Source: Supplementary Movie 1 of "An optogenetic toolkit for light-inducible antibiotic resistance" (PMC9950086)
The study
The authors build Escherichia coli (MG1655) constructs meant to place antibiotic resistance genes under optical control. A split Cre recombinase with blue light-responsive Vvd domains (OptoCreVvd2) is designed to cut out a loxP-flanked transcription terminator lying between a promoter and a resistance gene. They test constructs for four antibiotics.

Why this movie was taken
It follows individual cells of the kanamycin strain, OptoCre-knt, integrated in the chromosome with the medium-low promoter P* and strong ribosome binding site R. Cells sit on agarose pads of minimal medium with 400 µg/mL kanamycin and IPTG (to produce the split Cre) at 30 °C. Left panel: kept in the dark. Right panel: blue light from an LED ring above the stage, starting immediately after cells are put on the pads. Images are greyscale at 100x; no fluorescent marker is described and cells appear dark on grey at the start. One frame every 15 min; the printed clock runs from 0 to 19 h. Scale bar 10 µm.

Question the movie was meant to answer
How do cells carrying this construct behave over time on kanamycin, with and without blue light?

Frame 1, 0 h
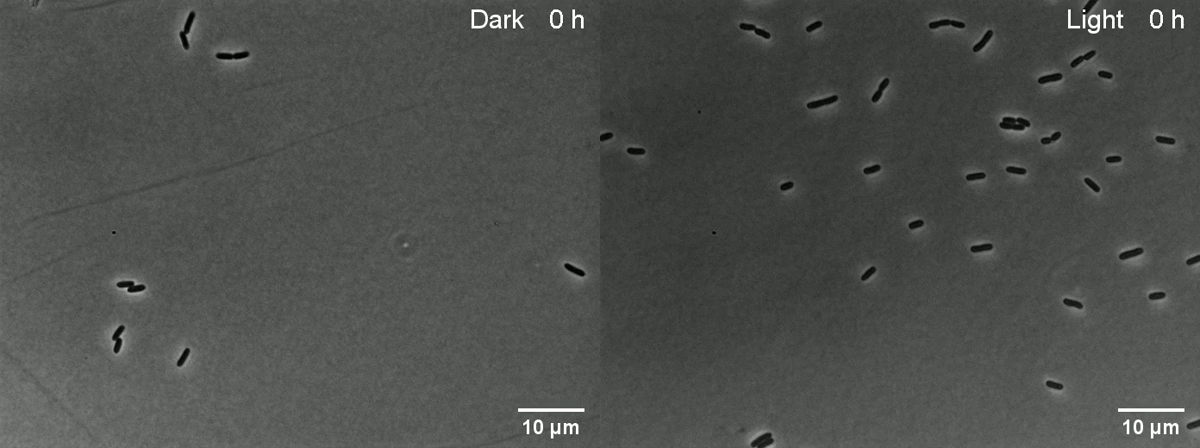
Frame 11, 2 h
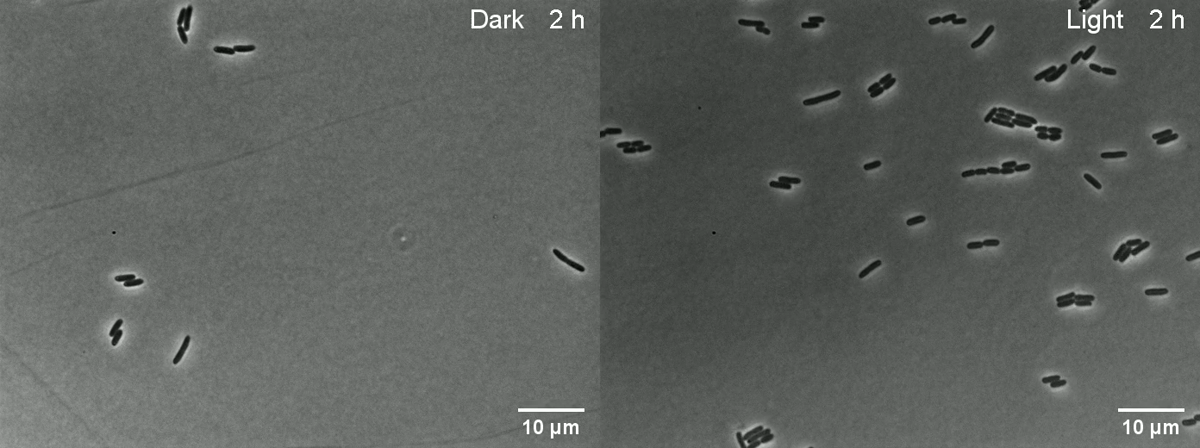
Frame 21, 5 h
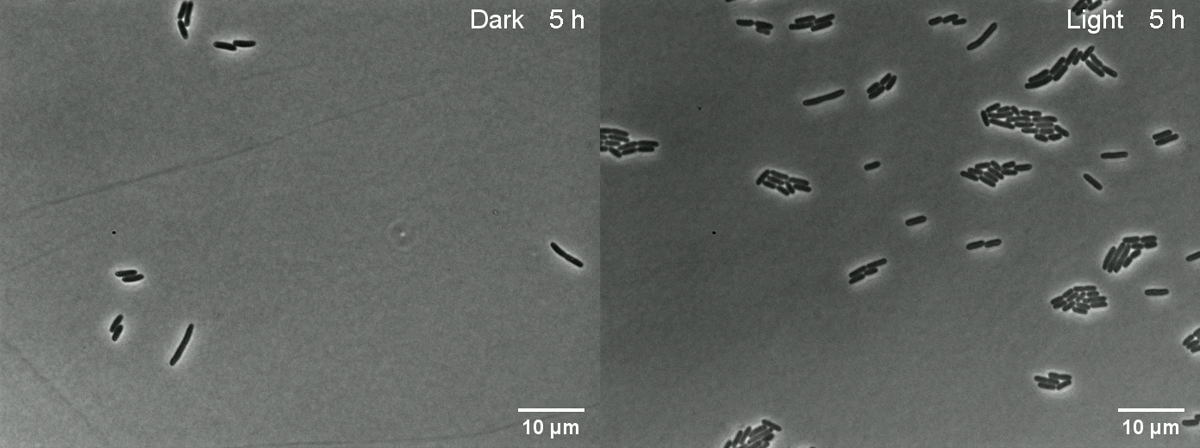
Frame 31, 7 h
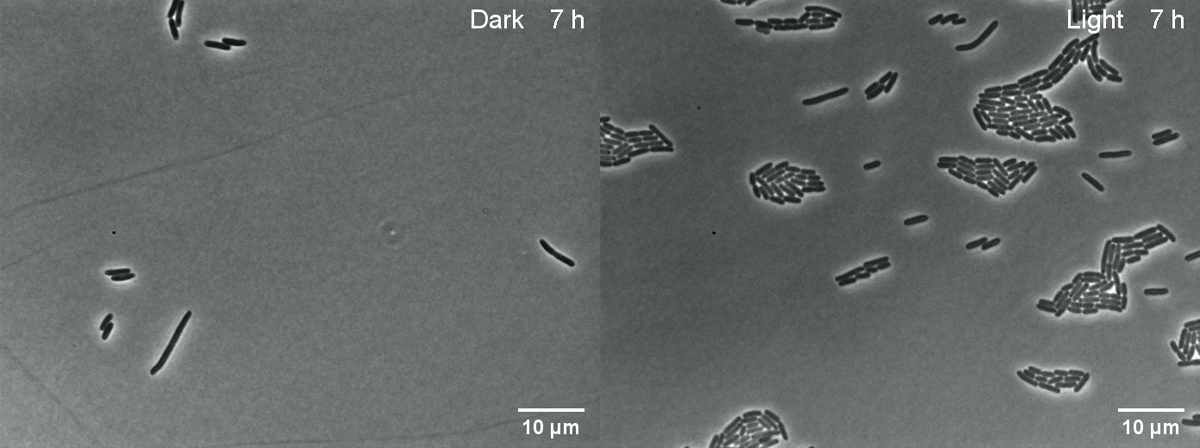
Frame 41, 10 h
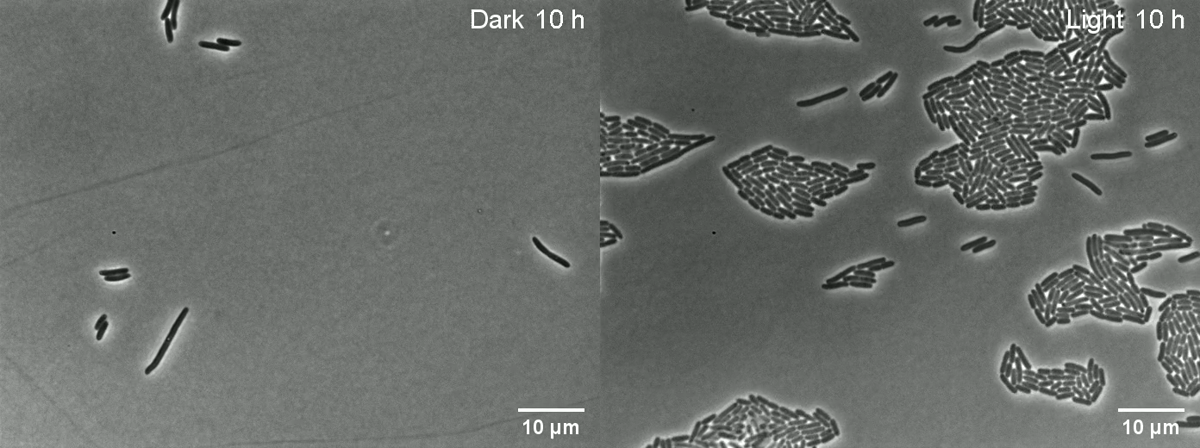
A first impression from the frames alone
Successful lit founders show no visible growth lag in kanamycin. Seen: this founder divides by about frame 5 and forms about four cells by frame 10, seven or eight by frames 14-16 and about twelve by frame 21, with no obvious pause. Known: light sensing, Cre assembly, excision, transcription and translation of knt all take time while the drug acts on ribosomes. Inference: either protection arises faster than damage, or drug entry is slow, or some founders had already excised the terminator (IPTG or handling leak) before time zero. The last would mean part of the light/dark contrast reflects pre-existing resistance. Only a handful of dark founders argue against it.

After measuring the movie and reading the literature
Some lit bacteria outgrow kanamycin without pausing
When light switches on a kanamycin-resistance gene, three of six measurable colony-founding cells grew on the drug with no early pause, while the other three grew slowly for two to three hours first; why they differ was not tested.

Nothing in this movie shows when resistance was switched on, so the cause of the early growth is untested. What can be measured is growth.

Kanamycin disrupts protein synthesis, and a lit cell must assemble Cre, remove a terminator and make the resistance enzyme while the drug acts. The first reader noticed a founder that grew without pausing. For that founder the observation holds: four cells by frame 8, 13-14 by frame 21, and 0.43-0.50 per hour over the first three hours.

It is not general. Of six isolated colony founders followed for five hours, three show no early slowdown and three start at 36-61% of their later rate. The slowest grew at 0.12-0.21 per hour for three hours, then 0.38. It later slowed again, so its rescue is partial. In the chloramphenicol movie 13 of 14 tracked lit founders started slowly.

Early growth also says less than it seems. Five lit cells that never made colonies grew at 0.24-0.41 per hour in the first hour and then stopped, and the named founder was already dividing at frame 1. When only separately tracked cells are counted, winners and losers do not differ significantly in hour one (p=0.13) but do in hour two (p=0.003). Protection therefore seems to matter from about the second hour.

The best reading is a race: Cre halves were made during two hours of IPTG, so some cells may switch before the drug bites. That is inference. Two facts weaken it: fast founders slow somewhat after three to five hours, by an amount that depends on the mask, and some dark cells also enlarge three- to four-fold without forming colonies, so leaky protection may contribute.

Pre-existing excision is a poor main explanation. None of six dark groups formed a colony; the paper counts 13% dark division, rarely repeated, and dark cultures with four hours of IPTG match Cre-less cells at 300 µg/mL. But this Cre-bearing strain was not tested for excision at time zero.

The paper reports a short pooled lag, plots early divisions, shows late rescue with chloramphenicol, and its Fig. 5a already places a fast and a slower founder side by side without comment that I found. Mixed fast, slow and arrested fates are known from tetracycline resistance. What is left is a small set of per-founder rates from one field. An excision reporter beside a pre-excised strain would settle the cause.

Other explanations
1. Excision before time zero; about 15% as main cause. For: never tested in this Cre-bearing knt strain; the paper sequenced a Cre-less cat strain. Against: if it explained the 3 of 6 fast founders it would have to be common, yet 0 of 6 dark groups made a colony here. The paper counts 13% dark division, rarely more than once. Dark P*-R cultures with 4 h of IPTG stay at Cre-less level at 300 µg/mL after 18 h. Stray light on the light sample alone before frame 1 is not excluded.

2. Leaky knt read-through buying time; about 15% as a main factor, compatible with the race. For: paper reports basal resistance; two dark groups and one filament grow 3- to 4-fold. Against: no dark colony.

3. Uneven drug uptake or cell state at plating; probably contributes. For: several losers barely grow in hour 1. Not separable here.

4. Measurement artefact: unlikely for early rates (three masks; counts). It cannot be excluded for the later slowdown.

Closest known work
PMC10988634 (opened, passages), the nearest: model with single-cell tetracycline data; isogenic resistant E. coli become fast-recovering, arrested, or slow 'moribund' cells that later recover or arrest. Same: three fates set early. Differs: drug-induced tet system, not light-triggered excision on kanamycin. What is left as new: per-founder rates for this construct and drug, in one field.
PMC9950086 (source, opened): pooled lag, first-division curve, delayed-light rescue with cat.
PMC7406350 (opened, passages): kanamycin-treated single E. coli stop growing, with large calcium transients after about 2 h. Differs: no inducible resistance, 100 µg/mL.
PMC7997657 (opened, passages): light-activated Cre within minutes in yeast; split Cre slower, about 6% dark background. Differs: organism, photodomains.
PMC10953537 (not opened; abstract): growth heterogeneity under chloramphenicol.
The original 2020 OptoCreVvd paper was not returned, so its kinetics were not checked.

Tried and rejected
A first-hour difference between winners and losers (p=0.02) is withdrawn: with merged groups removed it is p=0.13. 'All 11' slow starters in Movie 2 was a hand-picked list; a fixed growth criterion gives 13 of 14. A delayed toxicity dip in fast founders depends on the mask and is neither claimed nor excluded. Losers against six dark groups in hour 1: no difference, p=0.86.

